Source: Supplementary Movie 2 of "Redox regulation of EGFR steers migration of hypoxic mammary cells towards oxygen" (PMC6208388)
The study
The authors ask whether human epithelial cells respond to differences in oxygen. A small drop of cells is plated as a round cluster in a culture well and, a day later, covered with a glass coverslip. This confines the cells in a thin layer of medium, so that their own respiration can change the local oxygen level.

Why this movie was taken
It is part of the basic description of the confinement assay. The cells are very probably MCF10A, an immortalised, non-transformed human mammary epithelial line, expressing H2B-GFP, which labels nuclei green. Left panel, +C: confined under a coverslip. Right panel, NC: not confined. Live-cell imaging, with a printed clock running from day 0, 0:00 to day 2, 0:00; the methods give one image every 30 min. Scale bar 2000 µm. The image labelled "Cell tracks" at the end appears to be a projection of the time series, showing the paths of nuclei rather than one time point.

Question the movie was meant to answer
How do the position and movement of cells in the cluster change over two days, and does confinement make a difference?

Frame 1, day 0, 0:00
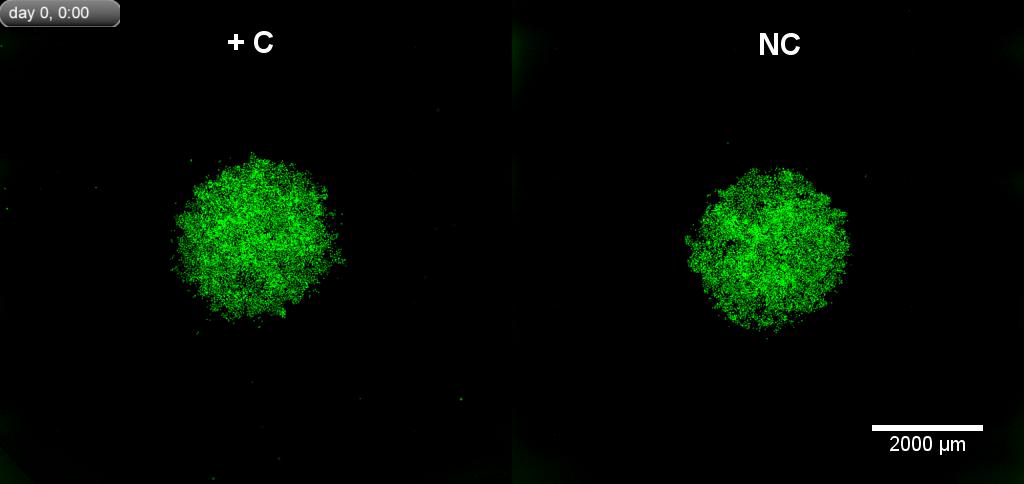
Each colony is a sheet of human mammary epithelial cells, very probably MCF10A, attached to the culture surface. Such cells normally crawl on actin-driven protrusions, hold neighbours through cadherin junctions, and divide when growth factors and space allow. Their mitochondria consume oxygen continuously. In the open well (NC), oxygen from the air diffuses down through the medium to every cell. Under the coverslip (+C), that vertical supply is blocked, so oxygen must come mostly sideways from the coverslip's edge, and a crowded colony could draw down its own local supply, most strongly at its centre. The experiment asks whether cells redistribute in response. H2B-GFP sits in chromatin, so it reports where nuclei are and how densely they are packed, not oxygen itself.

At this starting point the two colonies are closely matched: both are roughly round, nearly 3 mm across, and packed with nuclei. In the unconfined colony, small cell-free gaps and a ragged margin show that the cells have not formed a perfectly even sheet, probably a legacy of how the drop settled. Few cells lie outside either colony, leaving free surface all around. Neither colony yet has an emptied centre or a dense outer ring, so later differences can be judged against this shared start.

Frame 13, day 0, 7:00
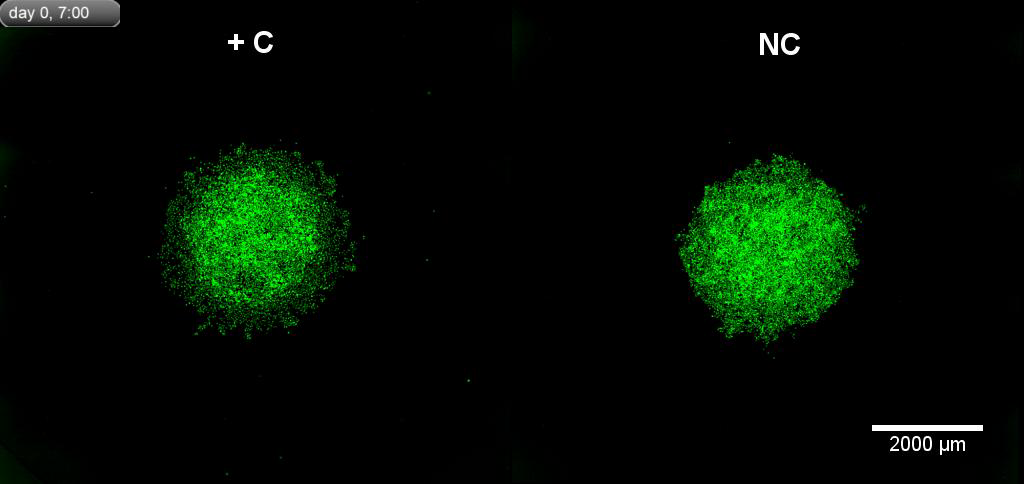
The confined colony is starting to disperse from its rim while its interior falls still; the unconfined one spreads as a cohesive sheet. Under the coverslip, peripheral cells move onto free surface and draw apart, leaving a sparse belt of nuclei around a still-packed core. The belt is recognisable by about 3-4 h and widens steadily. The rim advances roughly 250 µm, against about 150 µm in the open well. There, the margin stays compact and the internal gaps close, as expected if cells crawl and spread into free space while holding their neighbours; division may contribute.

From about 2 h, confined core nuclei keep almost the same arrangement from hour to hour, whereas those in the equally packed open colony keep changing places. Cells deep inside have probably run short of the oxygen that fuels crawling, though the movie does not report it. Rim cells may respond first because oxygen should rise most steeply there. Directed movement up that gradient would fit, but so would faster undirected crawling with weaker cell-cell adhesion, or a gradient of acid or nutrients; nuclear positions alone cannot separate these.

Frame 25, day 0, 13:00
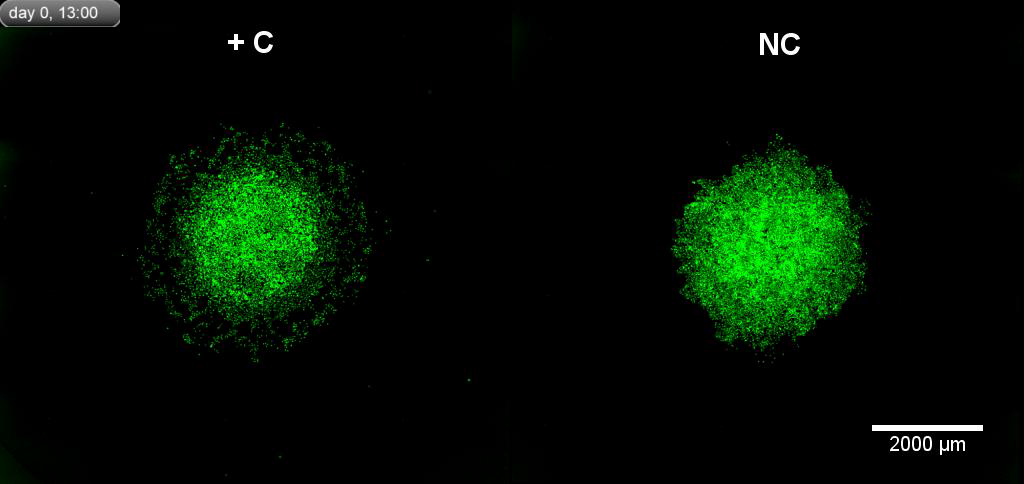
The confined rim cells have left the colony behind and are travelling outward together, faster than before. Their front gains roughly 350 µm in six hours, about 60 µm/h against some 35 µm/h earlier, while the open-well margin advances only around 150 µm. The migrants now form a faint outer ring, separated from the packed core by a slightly sparser zone. Random crawling alone should thin nuclei out steadily with distance, so this ring favours directed, outward-biased movement, though it does not identify the cue.

The confined core barely expands and narrows slightly as its edge sheds cells, while its inner nuclei hold almost fixed positions. Crowding alone is an unlikely restraint, because the brighter, at least equally crowded open-well centre keeps rearranging. Uniformly low oxygen, leaving little energy to crawl and little gradient to follow, would fit better but remains a guess.

The unconfined sheet stays cohesive, and its H2B-GFP signal strengthens toward the centre, probably through division. The confined core does not brighten likewise, but low oxygen could also slow GFP maturation, so this is not clean evidence of reduced proliferation.

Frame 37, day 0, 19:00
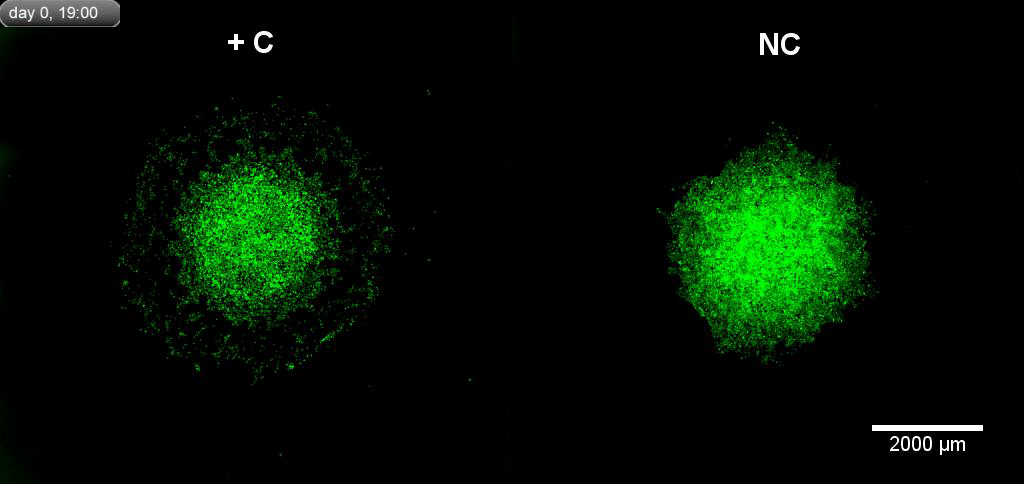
The confined migrants have become a distinct travelling ring, separated from the core by a sparser belt that still holds many stragglers. The front gains another 400 µm or so in six hours, roughly 65 µm/h, so it has kept its pace, whereas undirected spreading should slow with time. This strengthens the case for directed movement up a gradient that travels with the cells. The ring's own respiration, added to the core's, could keep oxygen lower behind the ring than ahead of it, but the movie measures no oxygen, and another consumed nutrient or a secreted repellent would also fit. On one side the front cells gather into a short, dense arc a few hundred micrometres long, so some migrants keep or regain contact while moving.

The core stays packed at its centre, while its edge now loosens and broadens slightly. Some of its cells may be following more slowly, or held in the migrants' depleted wake.

The unconfined margin gains only about 100-150 µm and forms small lobes of cells still joined to the sheet. Its centre brightens further, consistent with division, though increased reporter or cell crowding could contribute.

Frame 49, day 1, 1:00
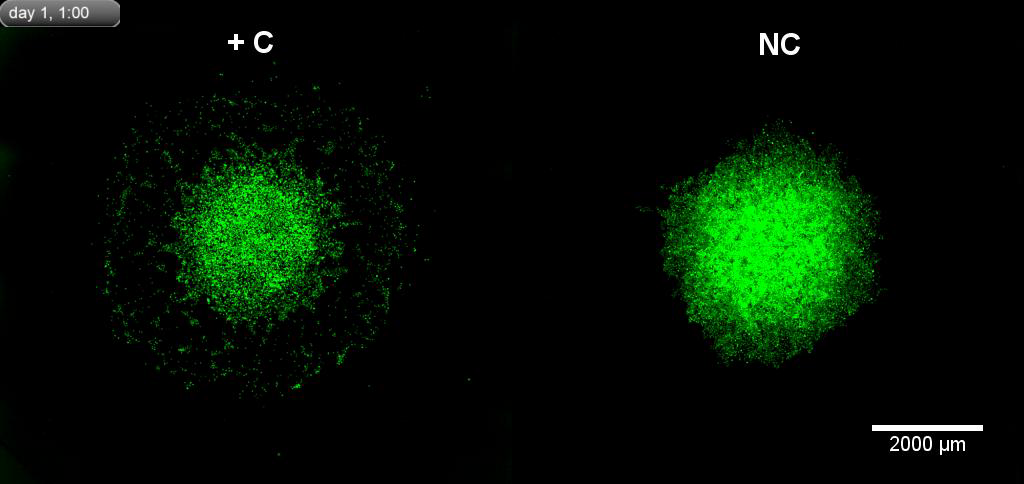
The confined migrants keep moving outward at about the same pace, but their ring is thinning and becoming patchy. The front gains about 380 µm on average, a little over 60 µm/h, with wide variation between directions. The ring holds roughly a quarter fewer cells than six hours ago, while the belt behind it holds about twice as many, so thinning probably reflects cells falling behind as well as stretching over a longer circumference. Lower density should mean less collective respiration, which could flatten any oxygen gradient the cells make for themselves; that link is a guess, and their speed shows no sign of it.

The dense arc at the front draws together into a compact cluster, while scattered cells occupy the belt. The core's edge frays into short outward projections, while its packed centre barely changes. Some edge cells are probably leaving too, but without forming a second ring.

The unconfined sheet gains only about 100 µm. Its H2B-GFP signal strengthens centrally while the margin becomes comparatively dim, consistent with crowding and division inside and spread-out cells outside. One thin file of cells extends from the margin, showing that open-well cells can move outward locally without general dispersal.

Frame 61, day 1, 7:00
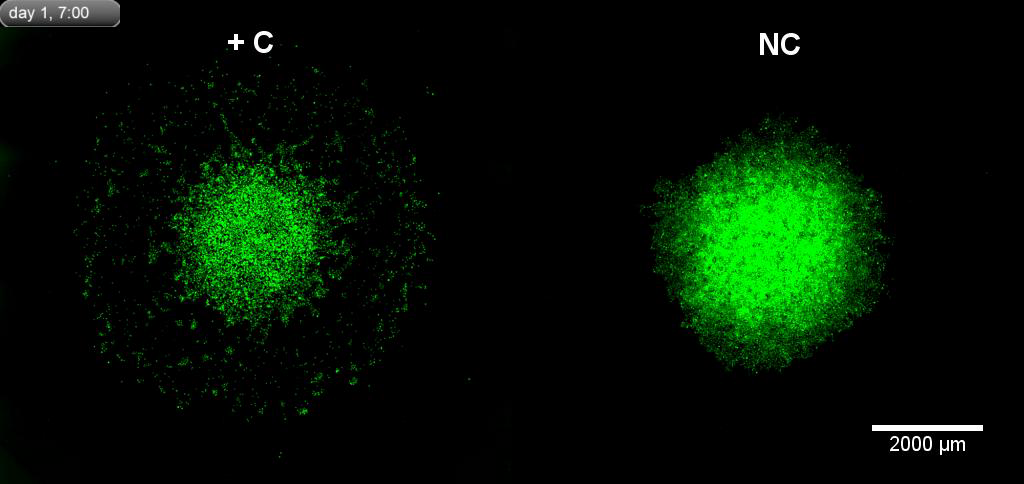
The confined migrants are still heading outward at full pace, even as they spread more thinly. The front gains roughly 350-450 µm, about 65 µm/h, widening the population to about 6.5 mm. Dilution has not stalled them: either few cells suffice to maintain a local gradient, or the cue is set by the whole respiring colony and the supply from beyond it. Persistent outward polarity would also fit.

Behind the front, the belt holds scattered cells and the ring's inner border has blurred. From about day 1, 4:00, thin radial files of nuclei grow out of the core's edge, one reaching several hundred micrometres. These cells probably follow one another, by contact or along a shared path. The packed centre remains in place.

The unconfined sheet advances only about 100 µm and almost overtakes its outlying file. Its H2B-GFP signal continues to rise centrally, though near-saturated display hides how much.

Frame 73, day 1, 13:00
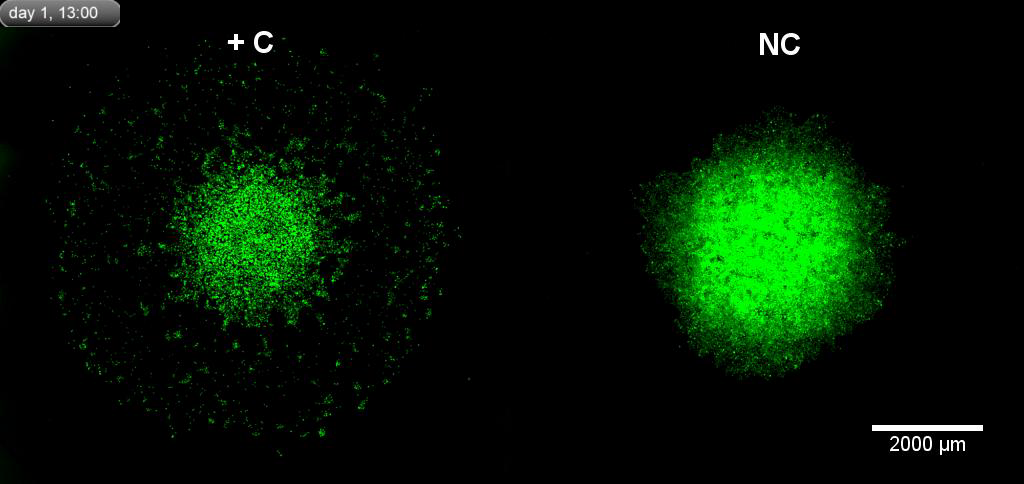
The confined migrants keep moving outward at an almost constant pace, now far from the packed core. Their front gains roughly 300-500 µm, about 65 µm/h, bringing the population to about 7 mm across. Holding this speed while thinning further makes tight, cell-to-cell maintenance of a local gradient less likely; a broader gradient set by the whole colony, or persistent polarity, fits more easily, though the movie cannot choose between them.

The longest file at the core's edge breaks up between about 7:00 and 10:00: its tip separates as a small clump that heads outward, and the cells behind gather into a broader cluster. A file therefore seems to be a temporary way for cells to leave in small groups rather than a stable route. The packed centre stays put, so edge departures have not released its cells.

The unconfined sheet gains about 150 µm as attached lobes. Its H2B-GFP signal is still rising, but the rise is now seen mainly in a broadening zone outside the centre, whose display is close to its ceiling. The central plateau is therefore not evidence that division has slowed. Small dim patches are just becoming distinct there; cells may be packing unevenly.

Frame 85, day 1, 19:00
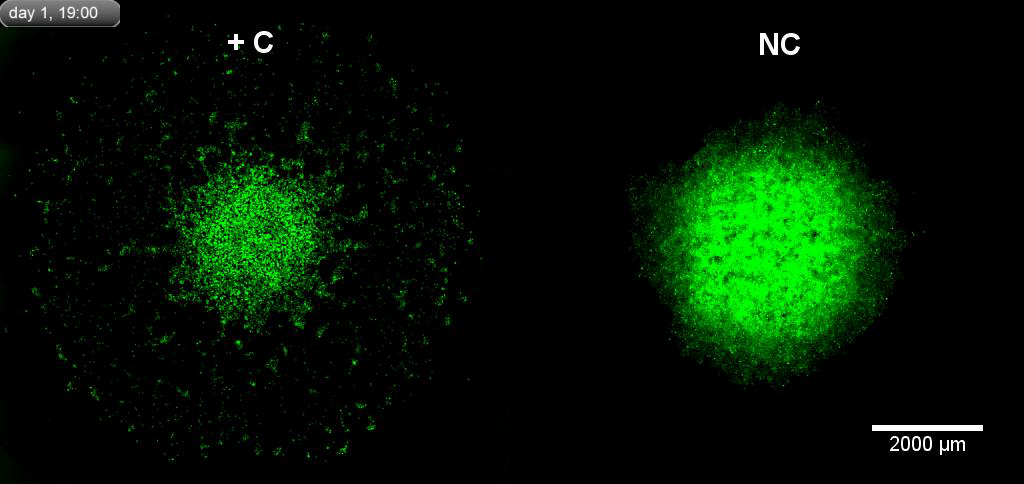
The confined migrants are still moving outward almost radially, with little sign of tiring. Their front gains about 300-400 µm, near 65 µm/h, and the population now spans roughly 8 mm. Many front nuclei sit in small clumps, probably a few cells keeping contact or recent daughters. For most of them the cue, or a memory of direction, therefore persists more than 2 mm from the core. A few lone nuclei that have run ahead begin to curve away, so it does not hold every cell.

The core remains packed and about its original width, while its edge again sends out radial files. One persists for about four hours, so file formation recurs. These cells probably still sense an outward bias but leave only a few at a time.

The unconfined sheet gains only about 100-150 µm. Dim patches in its centre hold their positions and grow more distinct, suggesting that cells there are gathering into denser areas with thinner ones between. Local contraction, stacking or cell loss could each cause this; saturation hides changes within the dense areas.

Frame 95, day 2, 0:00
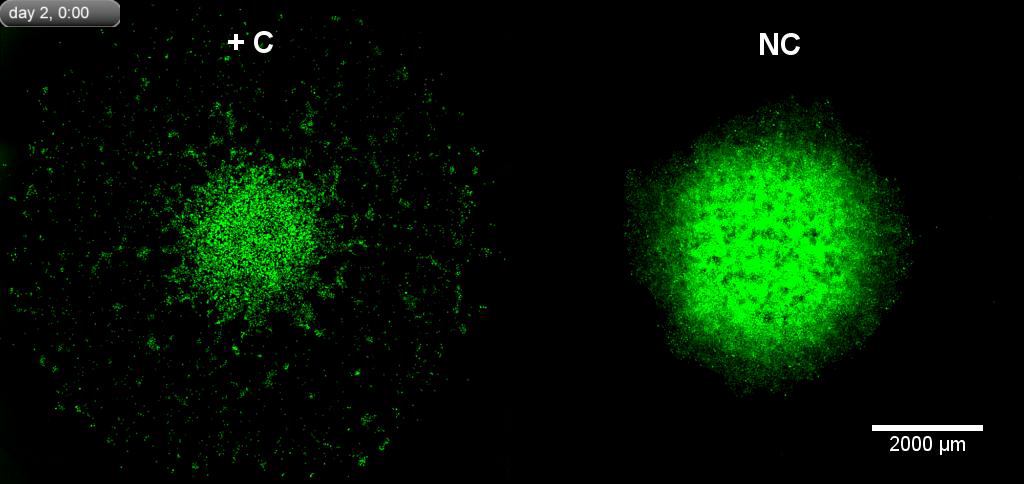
The confined migrants keep dispersing outward to the end of the second day, at near-constant speed. Where the front is still in view, it gains roughly 250-350 µm in five hours, about 60 µm/h, and the population spans at least 8.5 mm; some cells may already have left the field. Small clumps at the front travel outward as groups, so loose contact survives long-range migration.

The core hardly widens, and slightly wider dark spaces now separate its nuclei, while its fringe keeps sending out short files and clusters. Confinement has therefore split one colony into an early-leaving, outward-biased population and a largely stationary centre. Core and migrants together give about the same total H2B-GFP signal as at the start, whereas the open-well total has more than tripled, so the confined population has probably grown little, unless low oxygen holds back new GFP. The dispersal fits cells climbing an oxygen gradient made by respiration, but a changed oxygen supply was not tested here.

The unconfined margin gains only about 100 µm, bringing its two-day advance to roughly 1 mm, against nearly 3 mm for the confined front. Its central dim patches stay in place and a few enlarge, consistent with fixed local rearrangement or cell loss rather than dispersal.

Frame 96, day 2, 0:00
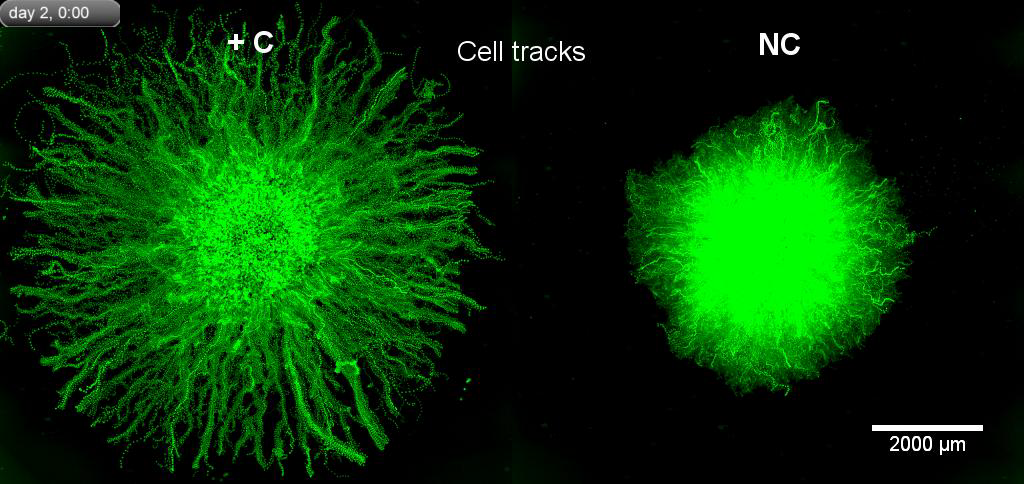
This frame adds no new time; it overlays nuclear positions across the two days, and it shows that most confined migrants travelled outward along long, nearly radial paths on all sides. Random crawling would have left tangled tracks, so directional bias is now much better supported. Thick bundles probably record clumps or cells following similar routes. One bright patch beyond the core's edge records a compact clump that lingered through much of day 1, gaining only about 250 µm outward in 17 h, while a neighbouring clump left the broad trail running outward from it at about 75 µm/h. Cells at nearly the same place can therefore respond very differently.

Some outermost confined cells, mostly lone ones ahead of the clumps, leave curved or looping dotted tracks, so they kept crawling but lost their radial heading. They may have outrun the gradient, which would favour external guidance over fixed polarity without identifying oxygen as the cue. Small gaps surviving in the core's middle show that many central nuclei hardly moved.

Unconfined rim cells leave shorter, wavier tracks, still broadly outward, as expected from cohesive spreading; saturation hides their centre.

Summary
Attached epithelial cells respire, crawl and hold their neighbours. A coverslip restricts oxygen supply from above, so a dense colony probably becomes oxygen-poor inside, with oxygen rising outward. Nutrients, wastes and secreted factors could also form gradients, and H2B-GFP reports only nuclei. Both colonies began nearly 3 mm wide. Under confinement, inner nuclei stopped changing places within about 2 h, while rim cells loosened within 3-4 h, formed a faint ring by 13:00, and left a sparser belt by 19:00. During day 1 the ring thinned as cells fell behind, yet its front kept advancing at about 60-65 µm/h, spanning about 8 mm by day 1, 19:00 and at least 8.5 mm at the end. The packed core stayed behind, repeatedly shedding short-lived files and clumps from its edge. The unconfined colony closed its gaps and spread as a cohesive sheet, its margin advancing about 1 mm. Its total signal more than tripled, consistent with division, though display saturation hides the centre; dim patches then became distinct there.

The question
The movie clearly answers the descriptive question for these two colonies: confinement turns slow, cohesive spreading into rapid outward dispersal of rim cells, while the centre stays packed and nearly motionless. The ring at day 0, 13:00 and the widening front at day 1, 7:00 and 19:00 show the positions changing. The track overlay shows long, mostly radial confined paths against shorter, wavier unconfined ones, so movement is directionally biased, not merely faster. The movie only partly supports generality, because it shows one colony per condition. It does not show that oxygen is the cue: oxygen is neither measured nor manipulated here, and confinement alters other solutes too. Other evidence does point to oxygen. A companion movie maps oxygen falling under a cell cluster within an hour, with a steep rise at its rim, and another shows cells labelled rho0 (respiration-deficient) dispersing less alone than when mixed with normal cells. Later work reports that confined MCF10A-type cells follow a self-made oxygen gradient that moves outward with them (PMC9667613).

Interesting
First, some outermost confined cells curve or loop after long radial runs. They may have outrun an external gradient, or their polarity may simply decay. The loops are clear, their cause uncertain. Mapping oxygen with a sensor film while tracking cells, then imposing or flattening the gradient, would separate these.

Second, the confined core freezes early and never brightens. Emigration balancing division does not explain this, because core and migrants together keep about the same total signal for two days. The cells may divide little, or low oxygen may hold back GFP maturation, which needs oxygen (PMC3439463). I am confident of the difference, not its meaning. EdU labelling, death markers and nuclear counts with an oxygen-independent dye would test it, and lifting the coverslip would show whether the core can move again.

Third, fixed dim patches appear in the unconfined centre during day 1. Local contraction, stacking or cell loss could produce them. I am moderately sure they are real, but saturation limits interpretation. Unsaturated confocal stacks with membrane and death markers, with and without myosin inhibition, would distinguish these.

